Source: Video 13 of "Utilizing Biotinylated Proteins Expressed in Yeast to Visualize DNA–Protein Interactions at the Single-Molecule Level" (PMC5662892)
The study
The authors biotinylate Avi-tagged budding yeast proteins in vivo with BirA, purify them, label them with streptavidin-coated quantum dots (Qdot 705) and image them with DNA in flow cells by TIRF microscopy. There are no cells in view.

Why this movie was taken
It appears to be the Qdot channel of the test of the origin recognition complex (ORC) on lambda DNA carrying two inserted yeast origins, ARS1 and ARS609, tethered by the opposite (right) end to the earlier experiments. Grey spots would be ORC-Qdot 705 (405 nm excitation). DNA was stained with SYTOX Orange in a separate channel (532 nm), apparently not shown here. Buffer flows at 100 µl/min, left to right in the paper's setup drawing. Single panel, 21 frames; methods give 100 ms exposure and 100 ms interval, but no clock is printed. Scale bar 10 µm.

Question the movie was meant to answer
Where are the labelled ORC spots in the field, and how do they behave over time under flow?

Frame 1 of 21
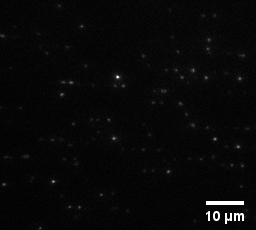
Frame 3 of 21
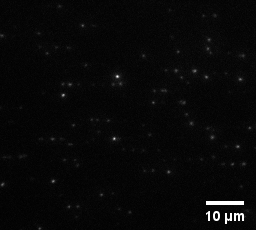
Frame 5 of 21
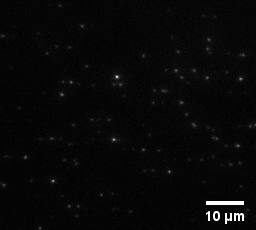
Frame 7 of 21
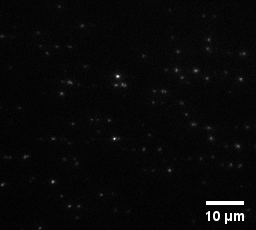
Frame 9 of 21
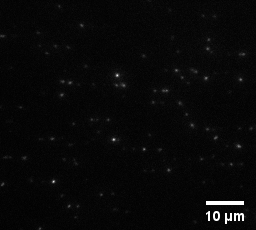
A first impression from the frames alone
One ORC creeps about 1.1 µm along its DNA toward a neighbour that stays put, mostly late in the movie, and may then pause. Seen: the gap to the next complex falls from about 2.8 to 1.7 µm while the other members of the row barely move. The advance is slow at first, fastest at about frames 16-19, and the last three frames look nearly level. Inference: DNA tethered upstream should stretch its farther members at least as much, so elastic motion does not explain one upstream member moving alone. ORC sliding fits best, and the complex starts away from the two recurrent positions. Published trap work reports that ORC diffuses on DNA until it recognises an origin [PMC7998030]. The motion runs only with the flow, so drag on the dot may bias it. A second, overlapping DNA molecule or a dot bridging two DNA segments are alternatives. The late pause rests on only three frames of a faint spot.

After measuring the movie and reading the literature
One origin-binding complex slides along its DNA
In this film one dot out of 96 tracked, presumed to be the yeast origin-binding complex, moves about 1 micrometre along its flow-stretched DNA while its neighbours stay nearly put, and the matching DNA film suggests that it moved over the DNA, a behaviour others have already measured in detail.

The origin recognition complex (ORC) marks where yeast DNA replication starts. Each grey dot is a quantum dot presumed to carry ORC, on lambda DNA tethered at its left end and stretched by flow. The claim concerns 1 dot of 96 tracked, on one DNA molecule. What would settle it (stopping or reversing flow, a longer film, a dot-only control on this DNA) is not in the files.

The motion is real. The upstream dot advances about 4 px (1 um) and its gap to the next dot falls from 2.75 to 1.65 um, while the other three shift by about 0.6 px or less. It is one continuous dot. The typical net shift of a dot is 0.36 px; the single larger value was two static dots confused. Most of the advance comes late, but the proposed pause fails: the last four frames still rise.

Video 12 shows the DNA of the same field, filmed together with the dots (r = 0.88). The row is one line of ordinary length and brightness. Two stationary dots sit at about 17 and 29 kb, the paper's ARS609 and ARS1 peaks. The moving dot goes from about 5 to 8-10 kb, away from either.

Did it move over the DNA, or did the DNA move? The share of DNA stain behind the dot rises from 0.10 to 0.17; the share between it and its neighbour falls from 0.26 to 0.17 at unchanged density. DNA carrying the dot would have kept the shares constant and crowded the gap. Against this, the stain estimate is noisy, lags the dot at frame 18, and some stain shifts from x 118-130 towards 130-137. The dot's jitter is also only weakly tied to its neighbours, so a second short segment or a bridging dot stays possible. Sliding or short hops: about 80%, inferred.

The cause is untested. Unbiased diffusion gives so large a shift in about 1-7% of runs at the fastest published ORC rate, and in 0.1% or fewer at slower published rates. The dot was picked from 96, so flow bias is neither shown nor excluded. Videos 7 and 10 gave 0 clear repeats; a few small shifts there were not resolved.

The source paper reports averaged positions only, and its Fig. 6B blurs this dot without comment. Later papers measured ORC diffusing off origins and halting at them (PMC7998030) and saw displaced ORC pushed by flow (PMC8961423). This is a single, expected example of known behaviour.

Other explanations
1. Slack or elastic DNA carrying the dot (about 7%): for, the stain redistribution; against, the contour test and unmoved downstream spots. 2. Dot on a second short or looped segment, or a multi-protein Qdot bridging two segments (about 9%): for, spot 1's steps are only weakly tied to the other spots (r 0.20-0.30 against 0.56-0.89 among them), though a dot near the tether should move little anyway, and the paper says a Qdot can carry several proteins; against, one line of ordinary length and brightness. 3. Blinking or swapping of dots (about 2%): against, one continuous peak. 4. Field drift or surface rolling (about 2%): against, median net dx 0.01 px, dot stays on the DNA line. WITHIN sliding, flow-driven versus unbiased is unresolved: chance of this net shift without bias is 0.07 (D 1.0, 0.2 s), 0.013 (D 1.0, 0.1 s), 0.02 or 0.001 (D 0.6), and 0.001 or less (D 0.3). So if the slower published rates (0.15-0.28 kb2/s) apply, a bias would be favoured; with the faster rate (0.97) it is not needed. The dot was picked from 96. Attraction to the neighbour is unsupported.

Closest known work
PMC7998030 (opened, passages), nearest: yeast ORC diffuses on DNA off origins (about 1 kb2/s fast, 0.06 slow) and halts at origins, in ATP and ATPgammaS. Same: a mobile off-origin ORC, static ORC at origins. Differs: optical trap, organic dye, many traces. PMC8961423 (opened, passages): flow-stretched DNA; a few polymerase-displaced ORC were 'pushed by flow back to the origin and rebound' (their Fig. S6G, not viewed). PMC10593741 (opened, passages): fast ORC about 0.15 kb2/s on bare ARS1 DNA. Left as new: only one instance with a Qdot label on lambda-ARS DNA, in a film that predates these papers.

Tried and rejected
Late pause: rejected, slope in frames 18-21 is 0.41±0.14 px/frame. Slack transfer: made unlikely, not excluded. Repeats in Videos 7 and 10: no clear case. Directed motion: simulated, unresolved. Searches for flow-driven drift of proteins on DNA found nothing closer.

